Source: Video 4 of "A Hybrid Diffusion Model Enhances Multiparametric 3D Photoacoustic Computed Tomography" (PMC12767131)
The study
The authors image live animals with a 1024-element hemispherical ultrasound array that detects sound produced by pulsed laser light absorbed in tissue, here by haemoglobin. They train a diffusion-based deep-learning model to process images made with fewer elements and compare its output with full-array images.

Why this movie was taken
It tests the model on a living rat's brain during an oxygen challenge, with inhaled gas alternating between 90% oxygen/10% nitrogen (hyperoxia) and 10% oxygen/90% nitrogen (hypoxia). The switching times are not given. No dye is mentioned for this test. Colour is blood oxygen saturation (sO2), calculated from several laser wavelengths: blue 0%, red 100%. What brightness encodes is not stated. Left: all 1024 elements (reference). Middle: a cluster of 256 neighbouring elements. Right: the 256-cluster data after the model, adapted by transfer learning. The paper describes the brain view as cortical vessels extending from the superior sagittal sinus. Printed clock 0 to 360 s; no scale bar.

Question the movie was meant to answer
How do vessel appearance and sO2 over time compare between the three panels as inhaled oxygen is changed?

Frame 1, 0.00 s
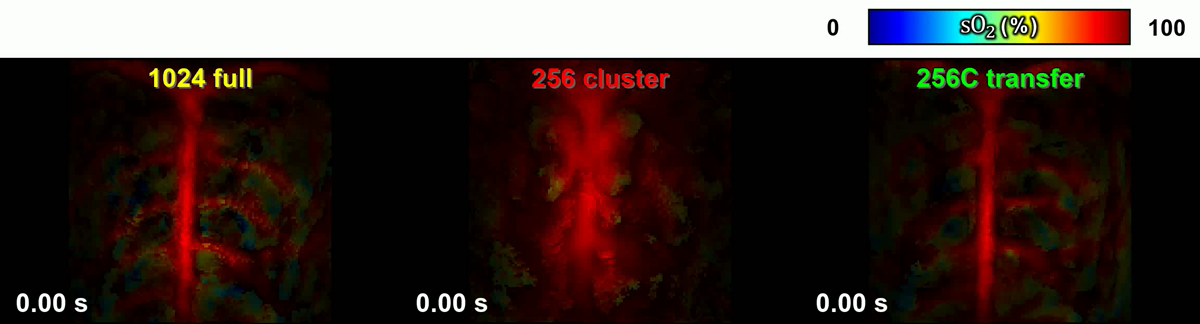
The system is the venous drainage of a living rat's cortex, seen through haemoglobin's own light absorption. Cortical veins on both hemispheres empty into the superior sagittal sinus along the midline, so sinus sO2 reflects what remains after the brain has extracted oxygen: it depends on arterial saturation, blood flow and metabolic rate together. Changing inhaled oxygen alters haemoglobin loading in the lungs, and the experiment asks how that change reaches the cortical vessels. Hypoxia normally lowers arterial and venous saturation, partly offset by cerebral vasodilation.

At the start, the blood is well oxygenated: in the full-array reference the sinus and its curved lateral branches read near the top of the sO2 scale. That is high for venous blood, so the rat is probably breathing the oxygen-rich gas, although wavelength-dependent light loss in tissue could bias the absolute value. Intermediate and low readings between vessels come from weak signal and need not mean hypoxic tissue.

The 256-element cluster also reports high saturation, but it smears the sinus into a broad midline band and loses most branches. The model output restores a narrow sinus and the main lateral veins, matching the reference's high sO2, with fainter, smoother fine branches.

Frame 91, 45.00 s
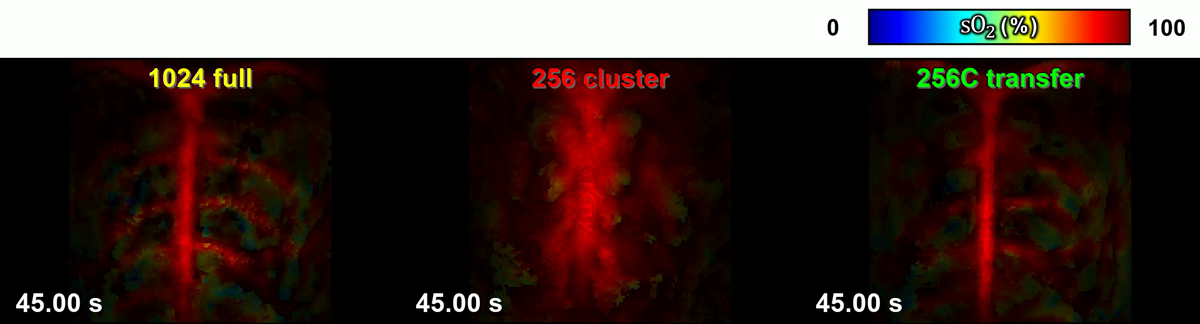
The cortical veins hold a steady, high saturation over these 45 s. In the full-array reference, the sinus reads about 95% in most frames and the main lateral branches stay high, with no sustained drift, so oxygen delivery to the cortex still comfortably exceeds extraction. This fits continued breathing of the oxygen-rich gas. If the gas has already been switched, its effect has not yet reached the sinus blood.

The reference breaks this pattern at 19 s, when the sinus reads about 62% and the lateral veins of both hemispheres about 44%, and less deeply at 21 s. The sinus is beaded in both frames and high again a second later. Blood cannot lose and regain that much oxygen so quickly along a whole sinus, so this is not desaturation, and the 256-element cluster reads near 98% at the same moments. At 30 s the roles swap: the cluster's sinus breaks into alternating bands of high and intermediate sO2 while the reference is uniformly saturated. A small movement between wavelengths, perhaps a breath, is one possible cause, since motion corrupts per-pixel sO2 (PMC9775698). The model shows only slight beading and stays above 90%.

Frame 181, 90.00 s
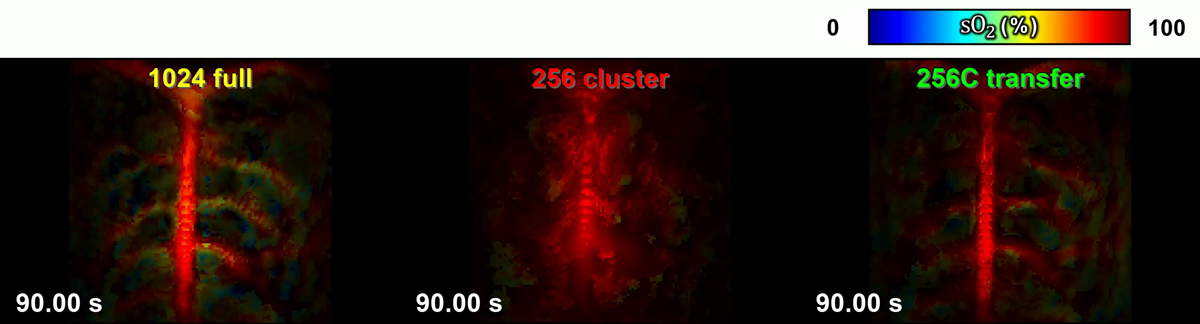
The cortical veins still show no sustained response to the gas challenge: between brief dips, the reference sinus keeps returning to about 92 to 95%. In the full-array reference, sinus and lateral veins drop together for single seconds, repeatedly from 49 to 57 s, at 72 s, and again from 79 to 89 s. At 79 s, the deepest, the sinus reads about 67% and the lateral veins about 61%. Each dip is reversed a second later, far too fast for the lungs to unload and reload the blood, so these are unlikely to be gas effects or real swings in flow. The lateral veins also shift mildly at 60 and 90 s.

At every sinus dip the 256-element cluster moves the other way, to 97 to 100% and without strong banding; its darker look is the top of the sO2 scale, not lost signal. At 64 s it is the cluster that bands, while the reference is uniformly saturated. One disturbance in the shared recording, such as motion between wavelengths, probably pushes the two detector sets in opposite directions. The model keeps a narrow sinus above 90% with some beading, so it does not reproduce the reference's dips.

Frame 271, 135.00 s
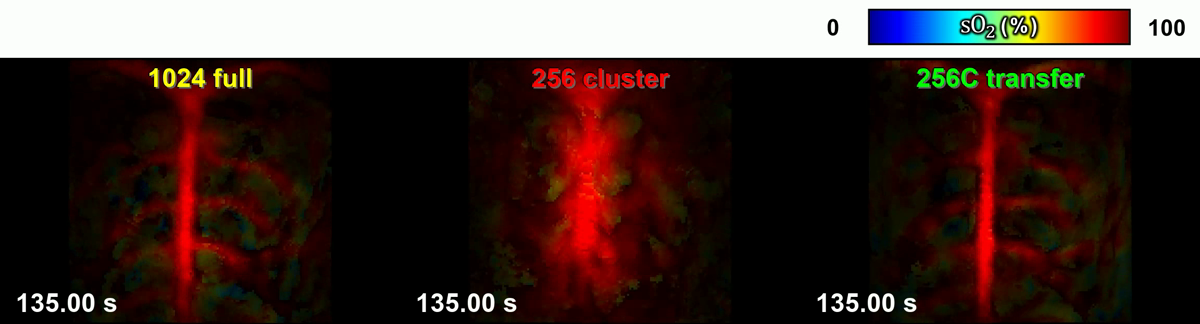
The sinus and cortical veins stay well oxygenated through this interval, with no sustained desaturation. In the full-array reference, the sinus reads about 95% from 90 to 128 s, then some two points lower to 135 s. All three panels share that small slope, so it may be real, but it is too slight to call a response to gas.

Brief dips continue. At 112 s the reference sinus reads about 64% and the lateral veins about 49%, nearly as low as at 19 s; smaller dips follow at 118 and 124 s. The 112 s dip is gone by 113 s. A real fall in oxygen delivery would need the blood to desaturate and reload within a second or two, so these are almost certainly measurement errors, although the sinus takes part in them.

The 256-element cluster reads 98 to 100% at each of these dips, and bands at 98 and 123 s when the reference is uniformly saturated. The opposite errors in the same second again favour one shared disturbance over changes in blood. The model becomes beaded at 112 s but keeps sO2 near 91%, closer than the reference to the level before and after.

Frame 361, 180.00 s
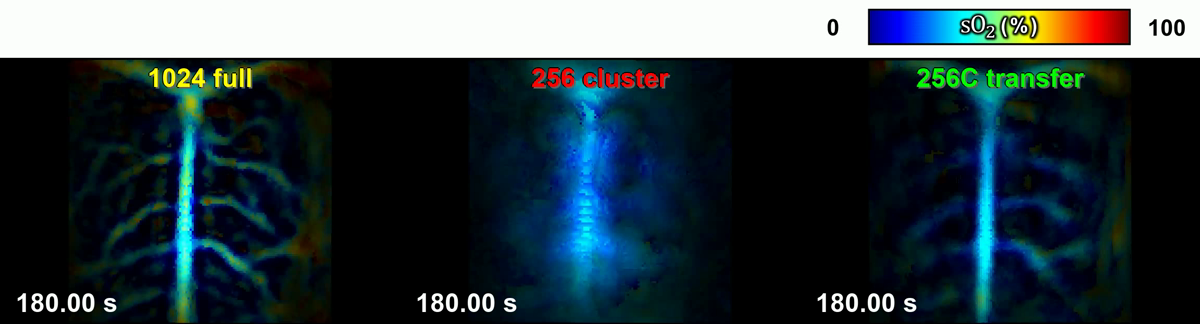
The cortex is now draining progressively less oxygenated blood: this is the first sustained desaturation, probably the response to the 10% oxygen gas. In the full-array reference, the sinus slips to about 89% by 142 s, falls to about 67% by 154 s, passes its halfway point near 164 s and reads about 37% from 170 to 180 s. The lateral veins of both hemispheres fall with it, as expected when less oxygen is loaded in the lungs and the cortex keeps extracting what arrives.

A decline over tens of seconds is slower than a rat's few-second circulation time, so gas mixing and washout of oxygen stored in the lungs probably set its pace. Haemoglobin also stays nearly full until arterial oxygen pressure has dropped a long way, so the gas was probably switched before the veins changed.

Single-second swings ride on the fall. The reference plunges at 157, 170 and 172 s (about 36, 15 and 22%) while the 256-element cluster jumps upward in stripes, and the two reverse at 165 s. The model follows the fall smoothly with narrow veins and ignores the plunges, but reads about 10 points below the reference from 158 to 165 s. Sharper reference branches need not mean vasodilation.

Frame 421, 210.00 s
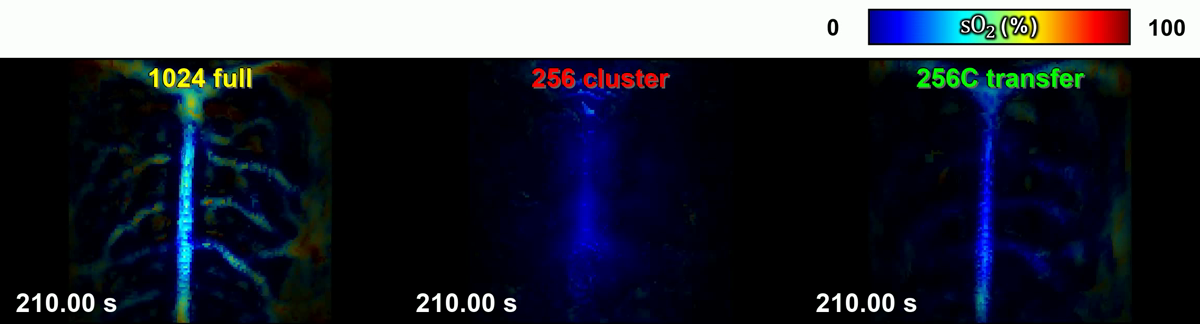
The cortex sinks the rest of the way into hypoxia and then levels off: its draining blood shows no lasting recovery, which fits continued breathing of the 10% oxygen gas. In the full-array reference, the sinus goes from about 37% at 180 s to about 34% by 190 s and settles near 27% from about 196 s. The lateral veins of both hemispheres settle slightly lower, near 20%. Less oxygen arrives per unit of blood while the cortex keeps extracting it. Whether cerebral blood flow limits the fall is open: it tended to rise in healthy people breathing 10% oxygen (PMC4904346) but fell in anaesthetised newborn rats breathing 8% (PMC13086530), and it is not measured here.

The swings on top are not physiological. At 185 and 194 s the reference plunges to about 14 and 4% while the 256-element cluster jumps to about 64 and 55% in stripes; at 195 s the reference rises to 40% while the cluster falls to 8%. The same blood cannot do both.

From about 196 s the cluster mostly reads near 12%. The model keeps the sinus narrow but settles near 17%, some 10 points below the reference, and its lateral veins fade, so it restores anatomy better than absolute sO2.

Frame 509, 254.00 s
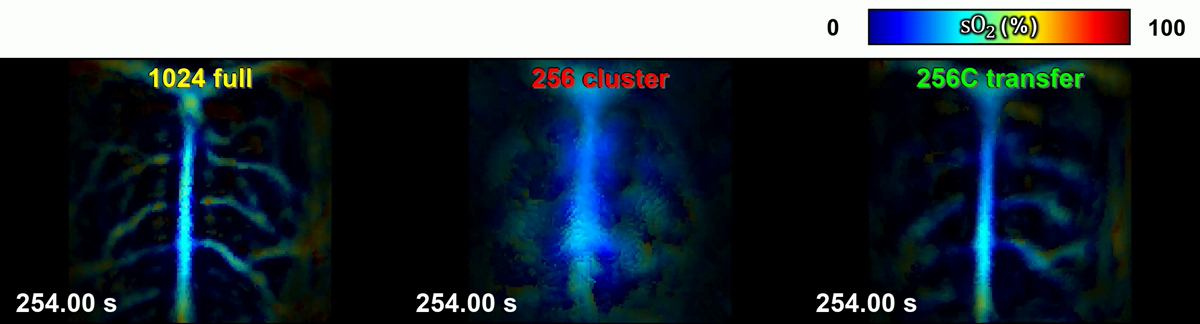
The cortical veins stay poorly oxygenated on a plateau that has lasted about 55 s by 252 s. In the full-array reference, the sinus median drifts only from about 28% to 24%, with the lateral veins near 20%. A plateau suggests that oxygen supply and extraction have reached a new balance on the hypoxic gas; flow may have helped set it, but is not measured.

Single seconds stray far from this level. The reference sinus jumps to 56 to 64% at 214, 220 and 230 s while the 256-element cluster reads 11 to 13%, and drops close to zero at 213, 231 and 252 s, with the cluster jumping to about 60% at 231 s. Such values come and go within a second or two, so they are errors, and the reference's own extremes should not be read as oxygenation. The model damps these swings but stays about 10 points below the reference's usual level.

At 253 to 254 s the sinus rises in all three panels, to about 36, 26 and 29% in the reference, cluster and model, and the model's lateral veins reappear. That agreement makes it a better candidate for real reoxygenation, and the gas may have been switched. However, 36% is still within the plateau's scatter, so the rise must persist to count.

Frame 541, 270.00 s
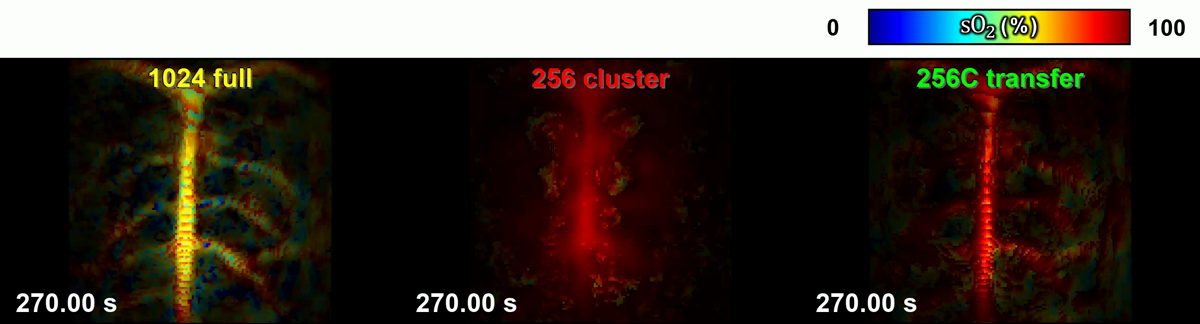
The cortex is reoxygenating: its draining blood climbs out of the hypoxic plateau within about 15 s, most likely because the gas has returned to 90% oxygen. In the full-array reference, the sinus and lateral veins of both hemispheres rise from about 35% at 254 s to 65% at 260 s and 81 to 85% by 268 s. All three panels share the rise, which supports 253 to 254 s as the start of true recovery.

The sinus passes from 40 to 80% in about 11 s, roughly half the time its fall through the same range took. Such an asymmetry is expected when breaths of oxygen-rich gas quickly lift lung oxygen above what haemoglobin needs to fill, whereas desaturation must first wash out a large store. Flow changed by hypoxia could also speed venous recovery, but is not measured.

The swings on top of this rise are probably artefact. At 258 and 263 s the reference drops while the 256-element cluster keeps rising; at 264 s the cluster falls in stripes while the reference is high. At 270 s the reference, about 90% a second earlier, falls to about 67% with beading as the cluster reads 99%. The model tracks the trend well at 260 to 262 and 267 to 268 s, lags at 264 s, and at 270 s, near 91%, lies closer to the trend than the reference does.

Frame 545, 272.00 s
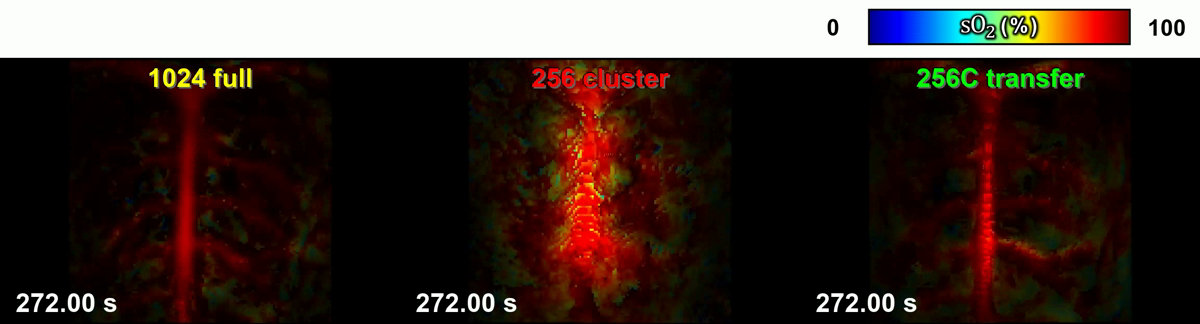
The cortex's draining blood is now close to its saturation before hypoxia, about 18 s after recovery began, as expected once the oxygen-rich gas reloads arterial haemoglobin and the cortex leaves more oxygen in the blood it drains. In the full-array reference, the sinus climbs from about 67% at 270 s to 85% at 271 s and near the top of the scale, without beading, at 272 s, and the lateral veins follow. Most of that 2 s jump is escape from the beaded dip at 270 s, since the sinus already read about 90% at 269 s; the believable rise is the smaller one from 81% at 268 s. The high level still has to persist.

The 256-element cluster stays high, near 89%, but breaks into bands at 272 s, just as the reference reads its highest. The model matches the reference well at 271 s, then keeps high sO2, near 95%, with a beaded sinus.

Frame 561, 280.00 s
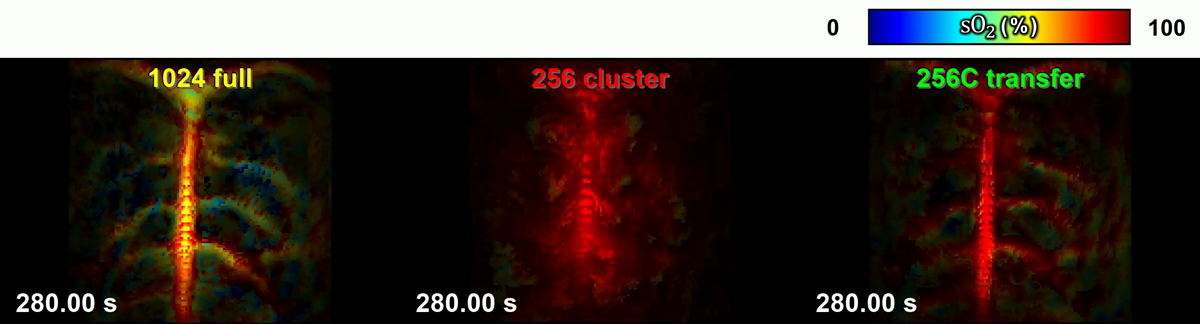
The reoxygenated cortex is holding its recovery: its draining blood stays well saturated to 278 s, about 24 s after the rise began. This persistence, missing from earlier rebounds, supports a return to the oxygen-rich gas. The best evidence is at 276 s, when the sinus reads uniformly high in all three panels and the lateral veins do too in the reference and the model. The reference then sits slightly below its 272 s reading, so that earlier value was probably a little too high as an estimate of the recovered level.

The reference's fall at 280 s, to intermediate sO2 in the sinus and lower in the lateral veins, is probably not renewed hypoxia. It develops within 2 s with marked beading, while the 256-element cluster moves toward the top of the scale. Motion between wavelengths remains likelier, though later frames must show recovery. The model becomes beaded but keeps the sinus high, so it does not reproduce the reference's dip, whatever its cause.

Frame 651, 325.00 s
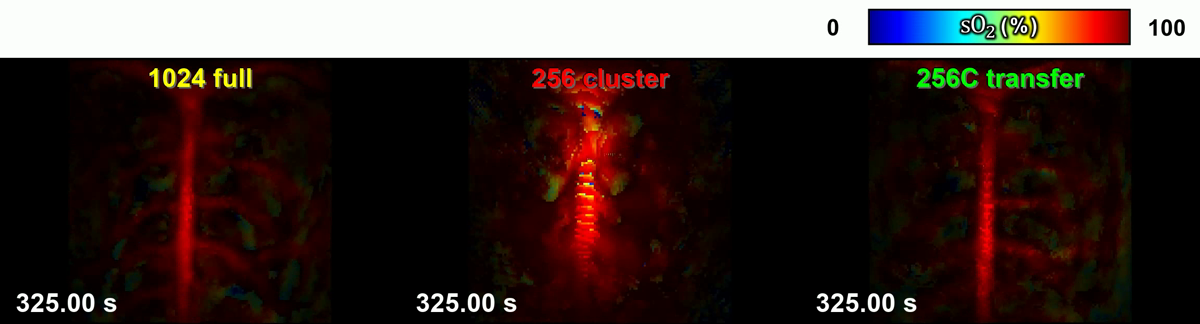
The reoxygenated cortex stays reoxygenated: its draining blood is still highly saturated at 325 s, about 70 s after recovery began, so the rat is probably still breathing the oxygen-rich gas. Between brief dips, the full-array reference sinus reads about 93 to 95%, as before hypoxia, and the lateral veins of both hemispheres are high. Supply again exceeds extraction, with no obvious lasting deficit. A flow-driven overshoot would be hard to detect so near the top.

The reference dips for a second or two at a time, often between 280 and 297 s and again at 311 and 323 s, to about 75 to 84% in the sinus with beading. The 256-element cluster reads 96 to 100% in nearly all of these. At 299 to 301 s and from 313 to 318 s the cluster instead breaks into stripes, spanning low to high sO2 at 318 s, while the reference is high and uniform. The errors in the two panels are thus tied in time but opposite in sign, and the beads and stripes recur at the same places along the sinus. That points to one shared disturbance seen differently by each detector set; motion between wavelengths remains possible, but the movie does not identify it. The model is beaded at 318 s but keeps narrow veins near 91%, suppressing most of its input's error.

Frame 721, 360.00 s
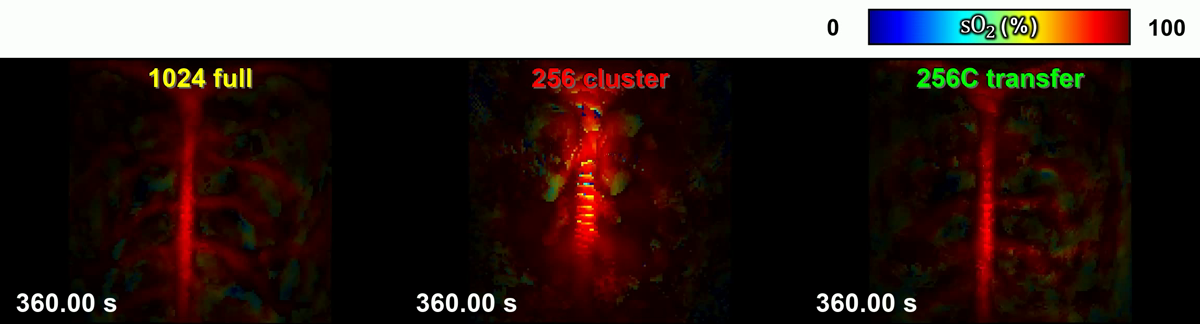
The cortex ends the movie reoxygenated, with no second sustained desaturation: its draining blood has stayed highly saturated for most of the roughly 105 s since recovery began, about as long as the hypoxic phase lasted. In the full-array reference, the sinus usually reads about 95%. It dips for single seconds at 326 and 357 s, to about 70% in the sinus and 60% in the lateral veins, with beading, while the 256-element cluster reads 100%; neither dip persists. The rat is therefore probably still on the oxygen-rich gas, with supply and extraction back at their earlier balance and no visible lasting deficit.

The cluster's stripes come and go: they are absent at 331 and 357 s, strongest at 343 s, when they reach down to low sO2 while the reference is uniformly saturated, and present again at 354 and 360 s. They recur at nearly the same positions along the sinus, even inverted during hypoxia, which fits a fixed pattern from sparse detection that a momentary disturbance brings out, and not blood. The model keeps a narrow sinus above 90% with slight beading, even at 343 s, though its lateral veins are patchy by 360 s. It recovers the sustained fall and rise better than the absolute level of sO2 in hypoxia.

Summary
Cortical veins on both hemispheres drain into the superior sagittal sinus, so sinus sO2 reflects arterial oxygen, blood flow and what the cortex extracts. In the full-array reference, the sinus read about 95% until about 130 s, probably on the oxygen-rich gas. It slipped to about 89% by 142 s, fell to about 37% by 170 s and settled near 27% from about 196 s, with the lateral veins falling alongside. It stayed there without clear further decline until 252 s. This fits less oxygen loaded in the lungs, continued extraction and a new balance; blood flow was not measured. Recovery began at 253 to 254 s, was nearly complete by about 272 s, and lasted to 360 s. Gas times are not given, so the switches are inferred. Many beaded swings lasting a second or two, in all phases, are measurement or reconstruction errors: blood cannot desaturate and reload that fast.

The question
For anatomy the answer is clear: the full array resolves the sinus and lateral veins, the 256-element cluster blurs them, and the model restores a narrow sinus and main branches, with fainter fine ones (0, 135, 254 s). For sO2, all three panels follow the same fall and recovery. On the hypoxic plateau, however, the displayed sinus reads about 27% in the reference, 17% in the model and 12% in the cluster, so the model removes only part of the cluster's downward bias. Before and after hypoxia the model and reference agree within a point or two. The reference and cluster err together but in opposite directions: when the reference dips the cluster reads high (19, 79, 112, 326, 357 s), and when the cluster stripes the reference is uniform (30, 318, 343 s). This suggests a shared disturbance in the recording, possibly motion between wavelengths. The model is steadier than either, so missing a reference dip is not necessarily a fault. Readings near the ends of the scale are approximate, and without blood gases true accuracy is unknown.

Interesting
First, desaturation was slower than recovery: the sinus took about 24 s to fall from 80 to 40% and 11 s to climb back. Washing out a large oxygen store, against quickly refilling haemoglobin on a 90% oxygen gas, could explain this; so could gas mixing or altered flow. I am confident of the asymmetry, less of its cause. Recorded inspired gas, arterial saturation and Doppler or speckle flow would test it.

Second, venous sO2 held a hypoxic plateau for about 55 s. Increased flow could have balanced reduced arterial oxygen, but published responses differ: flow tended to rise in people breathing 10% oxygen (PMC4904346) and fell in anaesthetised newborn rats breathing 8% (PMC13086530). The lateral veins look sharper on the plateau, yet in the reference they are no wider than before, so the movie does not support venous dilation; stronger contrast from deoxyhaemoglobin or the display is likelier. Diameters at an isosbestic wavelength, or two-photon imaging, would settle it.

Third, the veins recovered without an obvious lasting deficit or overshoot. The cortex may have tolerated this exposure well, but readings near the top of the scale could hide an overshoot, and venous sO2 does not report neuronal function. Confidence is moderate for the recovery, low for tolerance. EEG and tissue oxygen probes, with longer or deeper hypoxia, would test this.

